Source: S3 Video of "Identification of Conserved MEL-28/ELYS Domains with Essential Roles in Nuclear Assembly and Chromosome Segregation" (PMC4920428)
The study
The authors express full-length and truncated versions of MEL-28, a nuclear pore complex protein, fused to GFP in C. elegans embryos, and follow where each version goes and whether it can replace the normal protein.

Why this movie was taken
It tests a putative coiled-coil domain in the central part of MEL-28, which might take part in protein-protein interactions. Top row: control early embryo expressing full-length GFP::MEL-28. Bottom row: early embryo expressing GFP::MEL-28Δ1140–1186, which lacks amino acids 1140–1186. Neither embryo is said to carry untagged endogenous MEL-28. Left panels, greyscale: GFP fluorescence, reporting the tagged MEL-28. Right panels: apparently the matching transmitted-light (DIC) view; the caption does not label them. Confocal microscopy of live embryos dissected from adults, at 22–24°C; one frame every 3 s for 24 min, played at 60x. No clock or scale bar is visible in the frames provided.

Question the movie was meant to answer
Where is MEL-28 through the cell cycle in early embryos, and does removing the putative coiled-coil domain change this or not?

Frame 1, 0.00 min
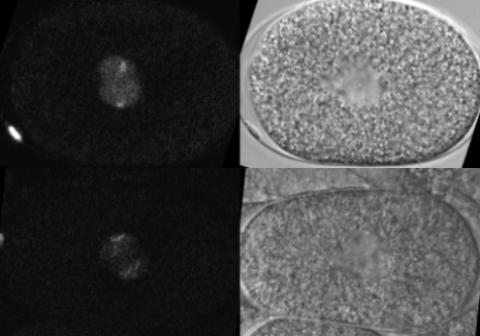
Each row shows a one-cell C. elegans embryo inside its eggshell, where the maternal and paternal pronuclei have come together and are about to share one spindle. MEL-28/ELYS is known from other work to sit in nuclear pores during interphase, move to kinetochores and spindle in mitosis, then bind chromatin at exit, where it seeds new pore complexes. The experiment asks whether residues 1140–1186, a putative coiled coil, are needed for any step of this cycle.

Both zygotes appear to be entering mitosis, around late prophase or prometaphase. GFP::MEL-28 fills two abutting lobes, the paired pronuclei, without a sharp continuous rim, and brighter patches within them probably mark condensed chromosomes. Loss of the rim fits prophase: in other zygotes GFP::MEL-28 leaves the envelope for kinetochores by pronuclear meeting, well before other pore proteins go (PMC10355831). The rimless signal therefore does not show that the membranes have opened. In transmitted light the control's yolk-granule-free nuclear area has an indistinct border and extends to the sides, probably toward centrosomes along the long axis.

The truncated protein shows a similar patchy distribution, somewhat dimmer, so it still reaches the nuclear region; the dimness could reflect expression or focus. The intense spot at the control embryo's end is probably a polar body, which would make that end anterior.

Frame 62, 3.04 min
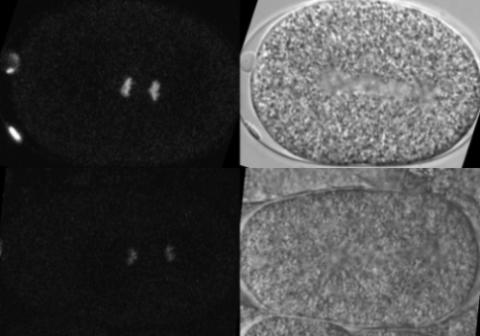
Both zygotes pass from chromosome congression through metaphase into anaphase within three minutes, and MEL-28 travels with the chromosomes throughout. The pronuclear signal resolves into a single plate, by about 0.7–1 min in the mutant and 1–1.5 min in the control. MEL-28Δ1140–1186 splits this plate into two parallel lines from about 2.0 to 2.3 min, as expected if it coats the poleward faces of sister holocentric kinetochores; full-length MEL-28 shows the same lines over part of its plate near 1.5 min and throughout at 2.3 min. The sisters part in both embryos between 2.3 and 2.5 min as two MEL-28 bars. The truncated protein therefore does not need the putative coiled coil to reach either face of mitotic chromosomes.

A haze surrounds the control's plate, probably a spindle or nuclear-remnant pool. It falls from about 20% to 6% of the plate's brightness before anaphase. In the mutant it is only about 2–4%, although its plate is still about 60–70% as bright as the control's, so dimness alone does not explain the difference; focus or display scaling might.

Both plates shift away from the presumed anterior before anaphase, probably drawn by stronger posterior cortical pulling. The mutant's plate also swings from side to side in metaphase, and both spindles rock once anaphase starts. A second labelled body, probably another polar body, comes into focus at the control's anterior.

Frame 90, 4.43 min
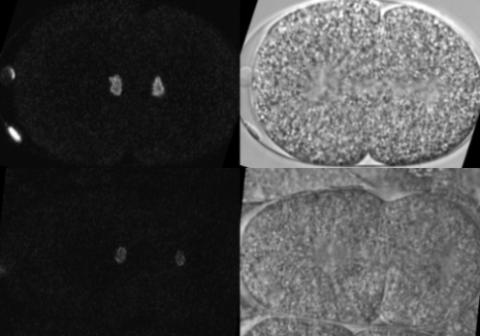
Both zygotes leave anaphase and enter telophase and cytokinesis, while MEL-28 changes from coating chromosomes to outlining new nuclei. The separated bars broaden into compact bodies with brighter edges and dimmer centres, most clearly by 4.2–4.4 min. This fits MEL-28 gathering at the chromatin surface, where pores and envelope are probably reassembling, although GFP alone cannot show that the envelope is sealed. MEL-28Δ1140–1186 forms similar, fainter rims at about the same time, so this step does not visibly need the putative coiled coil either.

The chromosome sets keep separating, and in both embryos their axis tilts back and forth until about 3.5 min, by roughly 10° to either side, then steadies. This is the known spindle rocking driven by cortical pulling, so it survives loss of the domain. The mutant's posterior set vanishes at about 3.5–3.8 min and then returns, so it probably left the focal plane.

Furrows start at about 3.5–3.7 min, slightly posterior of the middle, as expected for a larger AB and smaller P1. The mutant's ingresses mainly from one side and is deeper by 4.43 min.

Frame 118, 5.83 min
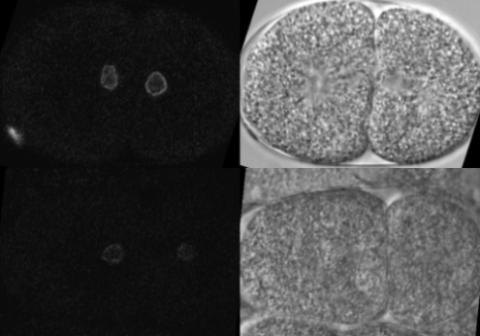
Both embryos finish separating AB from P1 while their daughter nuclei swell, and MEL-28 spreads from compact chromatin masses into thin rims around darker interiors. The new membranes span the imaged plane by about 4.9 min in the mutant and 5.4 min in the control. The control's P1 nucleus rounds up first, while its AB nucleus is still smaller and uneven. In other systems such growth needs a closed envelope and import through working pores, so import has probably resumed, though neither is seen directly.

MEL-28Δ1140–1186 also marks enlarging rims, clearest in AB, so losing the putative coiled coil does not visibly block its return to the nuclear periphery. Whether this protein alone supports the growth depends on no endogenous MEL-28 remaining. Rims dim as they widen, probably because the protein spreads over more surface, with some focus drift, since the control's polar body signal also fades.

The control AB nucleus lies between its aster, visible as a granule-poor centre with rays, and the new boundary, so it still trails its centrosome.

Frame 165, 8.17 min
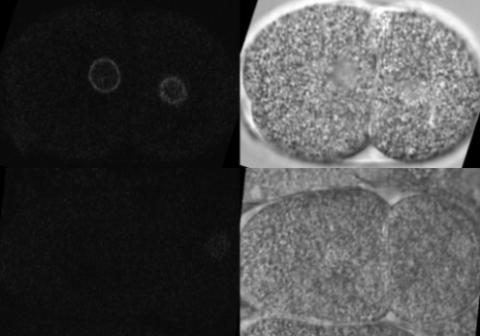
The two-cell embryos are now in interphase, probably replicating DNA, since early C. elegans cycles have almost no gap phases. In the control, MEL-28 stays at the periphery as both nuclei enlarge and round up: between 5.83 and about 8 min AB's section nearly doubles in area and P1's grows by about half, presumably through import and membrane supply. Which nucleus leads is uncertain. P1's section is the larger until about 7.6 min, but AB then appears as a filled disc at 6.4 and 7.0 min, so the plane was cutting it off-centre. P1's smaller, patchy ring at 8.17 min is likewise more likely an off-centre section than shrinkage.

The control's AB aster winds down: its granule-poor centre stretches into a bar by 6.2–6.6 min, then blurs, and its rays are lost by about 7.8 min. In other work, cortically anchored pulling and phosphatase activity take telophase centrosomes apart (PMC5829501). The whole view also softens from 6.6 min, so focus adds to this loss. A similar streak persists in P1. Nuclei move away from the shared boundary, probably drawn by remaining microtubules.

MEL-28Δ1140–1186 also holds expanding rims until about 7.4 min. AB's then disappears and P1's becomes barely visible, probably through focus drift on a weak signal, possibly with bleaching; this is not evidence of release from pores.

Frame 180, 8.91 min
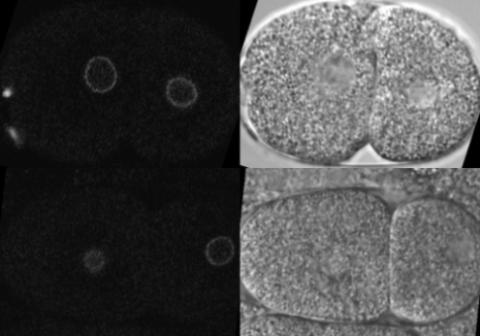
Both two-cell embryos remain in interphase, and MEL-28 stays at the nuclear periphery in AB and P1. In the mutant, P1 regains a thin, continuous rim by about 8.6–8.8 min and AB reappears as a small, hazy disc, as expected if the plane grazes the top or bottom of its nucleus. A whole rim sharpening within seconds is too fast for pore reassembly, which supports the earlier reading that focus drift hid MEL-28Δ1140–1186. The truncated protein therefore remains at the envelope without its putative coiled coil.

Control AB also carries a faint internal line of MEL-28, clearest at 8.2–8.4 min and glimpsed again at 8.8 min. This nucleus is still growing, so the line is more likely an infolding of the envelope or an interphase nuclear structure than condensing chromosomes.

The control's plane also shifts: both presumed polar bodies return from about 8.66 min, and P1's patchy ring becomes a clean circle nearly as large as AB's, so its nucleus had not shrunk. The granule-poor streak in control P1 fades by about 8.66 min, perhaps as its old centrosomal material finishes dispersing, though refocusing could also remove it. With rims intact in three nuclei and AB of the mutant cut off-centre, nothing yet shows envelope breakdown.

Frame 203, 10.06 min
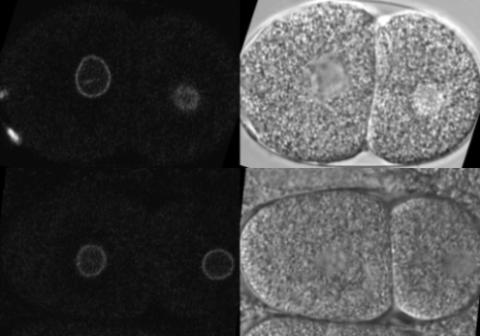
The control AB cell remains in interphase or is nearing mitosis, with its nuclear envelope still in place. Its nucleus enlarges and becomes slightly egg-shaped inside a continuous MEL-28 rim, and the short internal line of MEL-28 recurs in several frames from about 9.3 min. Because a similar line was present at 8.2–8.4 min, soon after the nucleus re-formed, it is weak evidence for MEL-28 on condensing chromosomes; an infolding of the envelope would fit better. By 10.06 min faint rays border this nucleus in transmitted light, possibly astral microtubules excluding yolk granules as centrosomes mature. AB normally divides before P1.

Control P1's ring becomes a hazy disc by 9.31 min, is almost lost at 9.86 min and returns by 10.06 min. The polar body signals dip and recover with the near-loss, so this is focus drift, not envelope breakdown.

In the mutant, AB's disc opens into a rim as the plane nears its equator, and P1's ring stays continuous. MEL-28Δ1140–1186 thus remains at the envelope, without a clear internal line.

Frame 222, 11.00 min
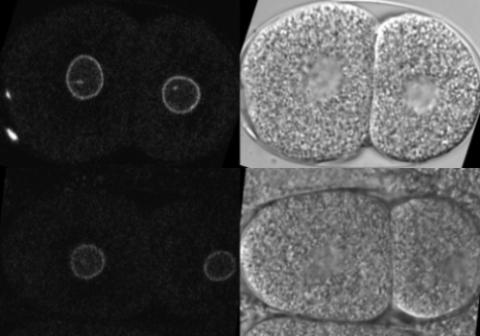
Both embryos remain at two cells with closed-looking nuclear envelopes, and the control nuclei show at most early signs of prophase. Control P1 regains a complete, round MEL-28 rim by about 10.36 min, confirming that its earlier haze came from the focal plane and not from envelope breakdown. Control AB stays egg-shaped, its long axis across the embryo. Centrosomes pulling from opposite sides could cause this, but the rays beside it have not become clearer.

A small internal MEL-28 focus appears in P1 from about 10.4 min, and AB's line or focus returns from about 10.8 min. P1 normally enters mitosis after AB, and another full-length embryo of this study carries a similar focus in P1 through much of interphase. An envelope fold or another interphase structure is therefore likelier than MEL-28 on condensing chromosomes, and neither focus stages its cell.

In the mutant, AB's rim widens slightly, through growth or refocusing, and P1's persists. MEL-28Δ1140–1186 thus still holds at the periphery; on its weaker signal, lack of a clear internal focus means little.

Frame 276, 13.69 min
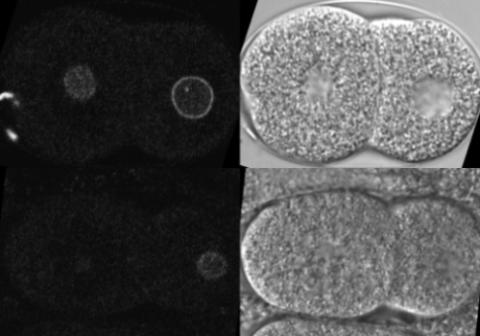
Control AB is probably in prophase, with MEL-28 leaving the nuclear rim for the interior. From about 12 min its rim narrows and blurs, and by 13.24 min the nucleus is a stippled disc, brighter inside than at its edge. Its section is also about a fifth to a quarter narrower, so the plane has moved off-centre, which exaggerates the loss. Yet true release is expected: in other work GFP::MEL-28 leaves the envelope early in prophase, ahead of most other pore proteins and of breakdown (PMC10355831), and another full-length embryo of this study loses AB's rim while the nucleus stays full-sized. Neither reading requires an open envelope. By 13.69 min the granule-poor area is smaller and irregular with radial streaks beside it, perhaps astral microtubules growing as centrosomes mature.

Control P1 keeps a crisp MEL-28 rim that widens, probably through continued import. Its interior slowly brightens relative to that rim, perhaps the first sign of the same change. Its persistent internal spot could be an envelope fold.

In the mutant, AB's rim shrinks to a disc and is nearly lost by 12.35 min, while P1's holds until it turns smaller and patchy at 13.69 min. Focus drift fits this, so MEL-28Δ1140–1186 shows no demonstrable defect in localization.

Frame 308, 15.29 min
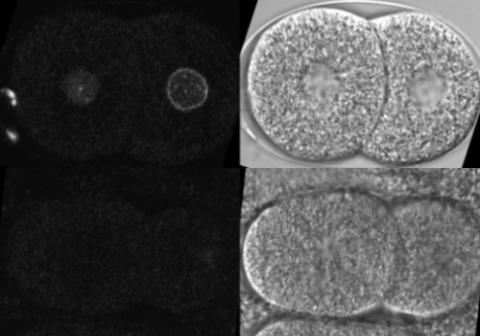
Control AB has probably reached late prophase, with MEL-28 already off the rim and inside the nucleus. Its disc stays rimless and diffuse while its edge softens, and small bright foci come and go within it, the strongest at 15.2–15.3 min, probably MEL-28 on condensing chromosomes. Because MEL-28 leaves pores before the membranes open, this does not show envelope breakdown, and AB's nucleus may also lie partly off-plane. The granule-poor area has a ragged border with radial granule rows, as growing asters would produce.

The AB–P1 boundary bows into P1 from about 14.2 min. In other wild-type embryos the same bulge reflects AB's higher cortical tension and peaks close to AB's envelope breakdown (PMC3254656), which supports AB nearing that step.

Control P1 lags, as expected: it keeps a complete rim, but the rim weakens against a brightening interior as more internal spots appear, while the nucleus keeps its full size. P1 is therefore probably starting the same prophase transfer, with MEL-28 loading onto condensing chromosomes. Its nucleus shifts toward AB, possibly carried by its centrosomes.

In the mutant, P1's disc fades by 14.24 min and AB is undetectable. Focus drift could explain this, so MEL-28Δ1140–1186 cannot be compared here.

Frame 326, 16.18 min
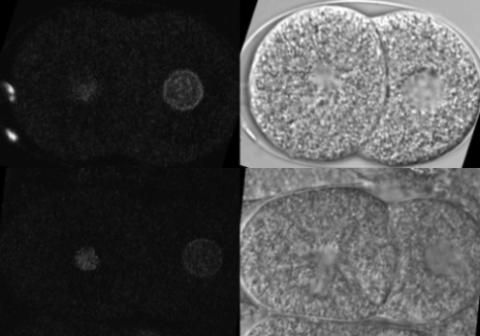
Both AB cells are close to or in prometaphase, while both P1 nuclei stay round and full-sized in prophase. Control AB's MEL-28 disc gives way to a small, irregular patch in a fading haze, as its granule-poor centre becomes more ragged and rayed. Breakdown and gathering of chromosomes would shrink the patch, but the loss of brightness could equally come from the nucleus slipping out of the plane, so AB's exact stage is uncertain.

The mutant comes back into focus abruptly at 15.59 min, and P1 immediately shows a round, full-sized nucleus with a thin rim, so its loss was focus drift, not breakdown. Its AB instead holds a compact, patchy, rimless cluster of MEL-28Δ1140–1186, with granule-poor arms radiating from the same area, probably aster and spindle regions. Breakdown therefore probably occurred while AB was out of view. The truncated protein again reaches mitotic chromosomes, and AB still leads P1, as in the control.

In both P1 cells the rim then fades into the interior without the nucleus shrinking, and in the control curved internal strands brighten. This fits MEL-28 leaving pores and loading onto condensing prophase chromosomes. MEL-28Δ1140–1186 makes this move at about the same time, so prophase release does not visibly need the putative coiled coil.

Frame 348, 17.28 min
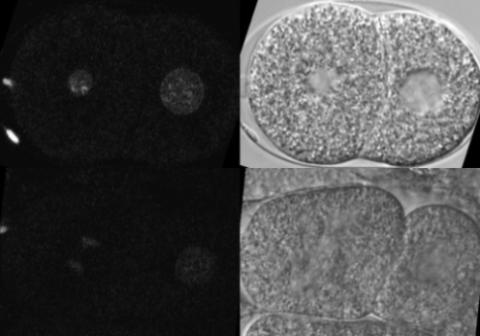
The mutant's AB cell enters anaphase. Its compact MEL-28Δ1140–1186 cluster resolves into two short parallel bars between 16.73 and 16.93 min, and they move further apart by 17.28 min. They separate across the embryo's long axis, as expected for AB's transverse spindle, while the granule-poor spindle region stretches between them. The truncated protein thus stays on sister chromosomes through a second division without its putative coiled coil.

Control AB's faint patch returns by 17.08 min as a compact disc with bright foci, as the polar body signals and AB–P1 boundary also change, so focus explains much of its earlier fading. The small, bright-spotted disc fits chromosomes gathering in prometaphase, though late prophase is possible. Its lag behind the mutant is not, from one embryo each, evidence of a domain effect.

Both P1 cells have now lost their MEL-28 rims. Control P1's broad disc is brighter inside than at its edge, with many foci, yet is as wide as the rimmed nucleus was, so an off-centre plane is an unlikely cause. Prophase release of MEL-28 from pores onto condensing chromosomes fits both P1 cells. Mutant P1 rounds away from AB, probably through rising cortical tension as AB divides.

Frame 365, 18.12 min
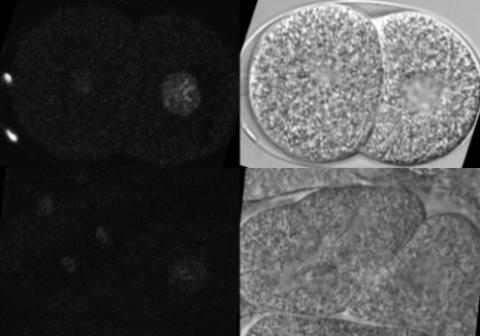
The mutant's AB cell moves from anaphase into early telophase. Its two MEL-28Δ1140–1186 bars keep separating and become compact bodies, with hints of a brighter edge by 18.12 min. This fits the truncated protein gathering on chromatin for nuclear reassembly, as after the first division. AB's spindle now runs obliquely, having turned by more than 20° since anaphase began, and its posterior end pushes over P1, placing the future ABp behind ABa. Confinement of the elongating spindle by the eggshell was one proposed cause; later work attributes the AB skew mainly to chiral counter-rotating cortical flows (PMC7394549). This movie cannot separate them. AB's surface dents on the side facing away from P1, roughly level with the spindle midzone, probably an early furrow. The presumed polar body moves toward this site, perhaps carried by cortical flow.

Control AB's MEL-28 abruptly becomes faint at 17.73 min just as the AB–P1 boundary sharpens, so focus again explains the loss better than release. Control P1's disc shrinks slightly while curved strands brighten inside it, strengthening the case for MEL-28 on condensing prophase chromosomes. Mutant P1's hazier, rimless disc fits prophase too but cannot be staged closely.

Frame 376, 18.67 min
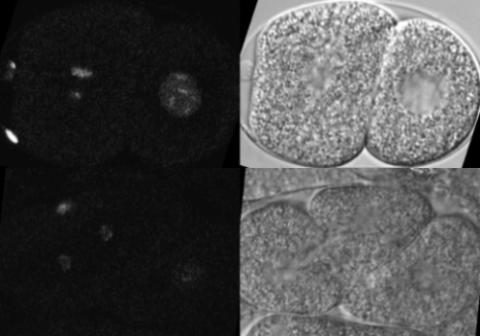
The control AB cell is now in anaphase, catching up with the mutant. MEL-28 sharpens from faint haze to a bar by 18.32 min, then appears as two unequal bodies separated across the long axis by 18.67 min. The weaker one probably lies partly out of plane. Control AB therefore kept MEL-28 on its chromosomes, and its recent faintness was largely focus. AB also becomes squarer, flattening at its anterior side and against P1, as spindle elongation and cortical contraction would produce. Its delay of about 1.7 min behind the mutant cannot be assigned to the deletion from one embryo each.

In the mutant, the dent deepens into a one-sided furrow advancing between the two nuclei, confirming AB cytokinesis. MEL-28Δ1140–1186 increasingly outlines the daughter bodies, consistent with nuclear reassembly, while the presumed polar body moves closer to the furrow.

Control P1 keeps a rounded, granule-free nucleus with bright internal strands, fitting prophase. Mutant P1's faint disc briefly shows a brighter internal line, perhaps condensed chromosomes, but its stage stays uncertain.

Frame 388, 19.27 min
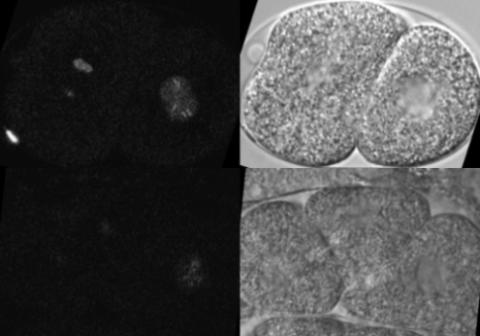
Control AB is in late anaphase or early telophase, and its spindle, like the mutant's, skews inside the eggshell. Its MEL-28-coated chromosome sets move further apart and their axis tilts. The set that was already weaker fades, probably moving further out of plane. One end of AB slides over P1 as the opposite end bulges anteriorly. By 19.27 min AB's anterior surface dents beside the polar body, possibly an early furrow.

In the mutant, a boundary now spans most of the width between the AB daughters, so cytokinesis is nearly complete in this plane. MEL-28Δ1140–1186 fades in both daughters by 19.27 min, as does the polar body signal, while P1 brightens. That opposite change favours refocusing over release from reforming nuclei.

Control P1's MEL-28 disc elongates and becomes notched around bright strands, as its granule-poor area turns ragged. Late prophase fits, with centrosomes perhaps deforming the nucleus. Mutant P1 resolves into a rimless, stippled cluster, probably condensed chromosomes carrying the truncated protein.

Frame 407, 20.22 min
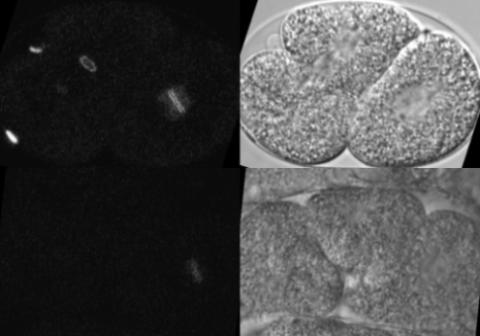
Both P1 cells now align their chromosomes at metaphase, and both versions of MEL-28 go with them. In control P1, the notched disc collapses from about 19.6 min into a bright irregular band, and by 20.2 min into a narrow plate that is partly split into two parallel lines within a haze. As in the first division, the lines fit MEL-28 on the opposite, poleward faces of paired holocentric chromatids, and the haze is probably a spindle or nuclear-remnant pool. The plate lies across the embryo's long axis, as expected for P1's lengthwise spindle.

Mutant P1's stippled cluster narrows to a bar by about 19.5 min, confirming that MEL-28Δ1140–1186 was on condensed chromosomes. Its two faces are not resolved here, although they were at the first metaphase, so a weak signal, tilt or focus is the likely reason. Haze around it is again fainter relative to the plate than in the control, about 8% against 15%, a smaller difference than in the zygote.

In control AB, the in-focus chromosome set becomes a small oval MEL-28 rim, consistent with pore and envelope reassembly. The anterior dent deepens into a furrow, with the second presumed polar body beside it. The mutant's AB daughter signals are undetectable, so their rims cannot be compared here.

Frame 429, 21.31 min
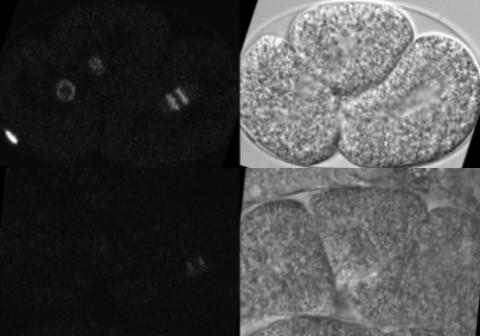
Both P1 cells pass from metaphase into anaphase almost together, with each MEL-28 version staying on the separating sister chromosomes. Control P1's plate splits into two bars by 21.11–21.31 min, as the surrounding MEL-28 haze fades and its granule-poor spindle region lengthens along the embryo. Mutant P1's bar resolves into two faces by about 21.0–21.1 min, then parts by 21.31 min. MEL-28Δ1140–1186 therefore again labels both faces of the plate, as it did in the first division. This near-synchrony, despite the mutant's lead in AB, also argues against a general division-timing effect.

Control AB completes cytokinesis in this plane by about 20.8–21.0 min, leaving an anterior daughter (presumed ABa) and one lying over P1 (presumed ABp). ABa's MEL-28 comes into view as a small disc and opens into a rim, partly through refocusing, while ABp's oval blurs and one polar body signal vanishes. The widening rim fits nuclear reassembly and early growth. The mutant's AB daughters remain too faint to compare.

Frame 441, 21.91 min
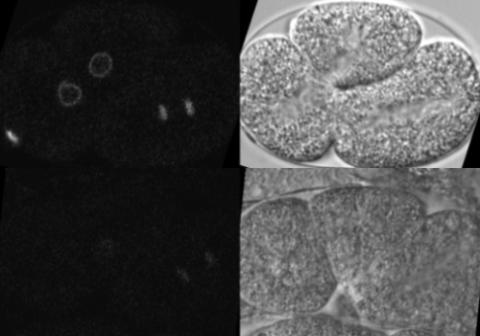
Both P1 cells carry anaphase forward almost in parallel, with each MEL-28 version staying on the departing chromosome sets. The gap between sets more than doubles in 0.6 min in both embryos. Both spindles also rock: the axis joining the sets tilts back and forth by about 15–20° within about half a minute, the control's ending closer to the embryo's long axis. This resembles the zygote's rocking and probably reflects cortical pulling on P1's asters, which loss of residues 1140–1186 does not abolish. The sets shorten into compact bodies without clear rims, so nuclear reassembly is not yet demonstrable there, and neither P1 shows a clear furrow.

In control ABa and presumed ABp, MEL-28 widens into thin rims. ABp goes from a smudge to a clean circle at least as large as ABa's. Refocusing contributes, but growth of both fits envelope expansion supported by import.

In the mutant's ABp, a faint MEL-28Δ1140–1186 disc appears from about 21.4–21.6 min and hints at a ring. This supports the view that focus hid it, and suggests that truncated protein stayed at the reforming nucleus, though rim quality cannot be compared.

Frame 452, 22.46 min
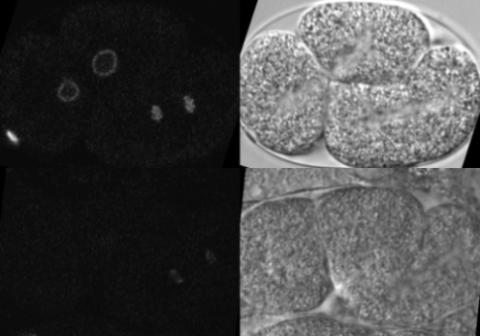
Both P1 cells move from late anaphase toward telophase, and each MEL-28 version stays with the departing chromosome sets. The sets keep separating in both embryos, but the gap grows by only about a quarter to a third, so the fast phase is ending, and the rocking damps. In control P1, most of the movement is by the anterior set. Its two sets broaden into lumpy bodies, with MEL-28 perhaps beginning to load around chromatin for nuclear reassembly. Neither P1 has clear rims yet. The control P1 surface is indented beside ABp, and by 22.46 min a short line runs inward from that corner. It may be a one-sided furrow starting there, although ABp's rounded end pressing in could contribute.

The mutant's presumed ABp briefly shows a larger, ring-like MEL-28Δ1140–1186 outline at 22.11 min, while P1's sets dim, then fades again. This opposite change points to focus, and supports peripheral truncated protein in this nucleus.

Control ABa and ABp keep MEL-28 rims, with no clear further growth in ABa. The borders of control P1 with both sharpen and straighten, probably through cell rounding and spreading contact, partly through focus.

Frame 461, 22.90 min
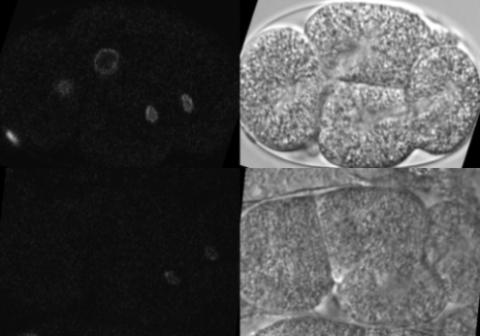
Both P1 cells enter telophase and start cytokinesis, as MEL-28 begins outlining their new nuclei. In control P1, a dent opens on the surface facing the eggshell by about 22.7 min and deepens quickly. The line from the corner beside ABp extends inward as a boundary, so this corner is the other side of the furrow. The cut lies toward the posterior, as expected for a larger EMS and smaller P2, while a granule-poor strip, probably spindle midzone, still crosses it. Mutant P1 shows a similar boundary by 22.9 min.

Control chromosome sets barely move further apart but smooth into ovals with brighter MEL-28 edges, consistent with pore and envelope reassembly. MEL-28Δ1140–1186 shows hints of the same edge on the mutant's sets, so this step again does not visibly need the putative coiled coil.

Control ABa's rim collapses to a haze as the polar body dims, so focus drift is likely; ABp's rim persists.

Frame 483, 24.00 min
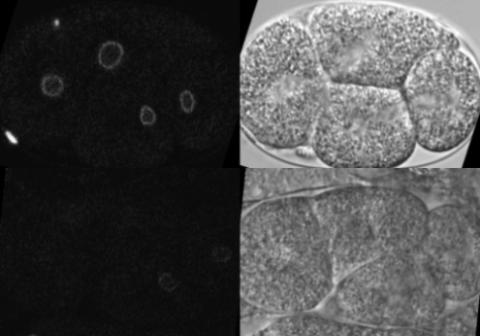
Control P1 completes cytokinesis in this plane, making the four-cell embryo, while MEL-28 outlines the nuclei of presumed EMS and the smaller P2. The furrow deepens from the eggshell side, and by about 23.45–23.65 min a continuous boundary replaces the granule-poor midzone strip. The two compact MEL-28 ovals open into rims around dark centres by 24.00 min, consistent with envelope reassembly and early, probably import-driven swelling.

MEL-28Δ1140–1186 makes the same change in the mutant's P1 daughters, whose bodies become faint, wider rings from about 23.65 min. A hazy disc also appears briefly in the mutant's anterior AB daughter at 23.45 min as the P1 nuclei dim, so focus probably hid that nucleus too.

Control ABa and ABp blur by 23.65 min and recover clean rims with the polar body signals, confirming focus drift.

Across these divisions, the truncated protein follows chromosomes and returns to nuclear rims without its putative coiled coil. Its dimness limits quantitative comparison, and localization alone does not show that it can replace normal MEL-28.

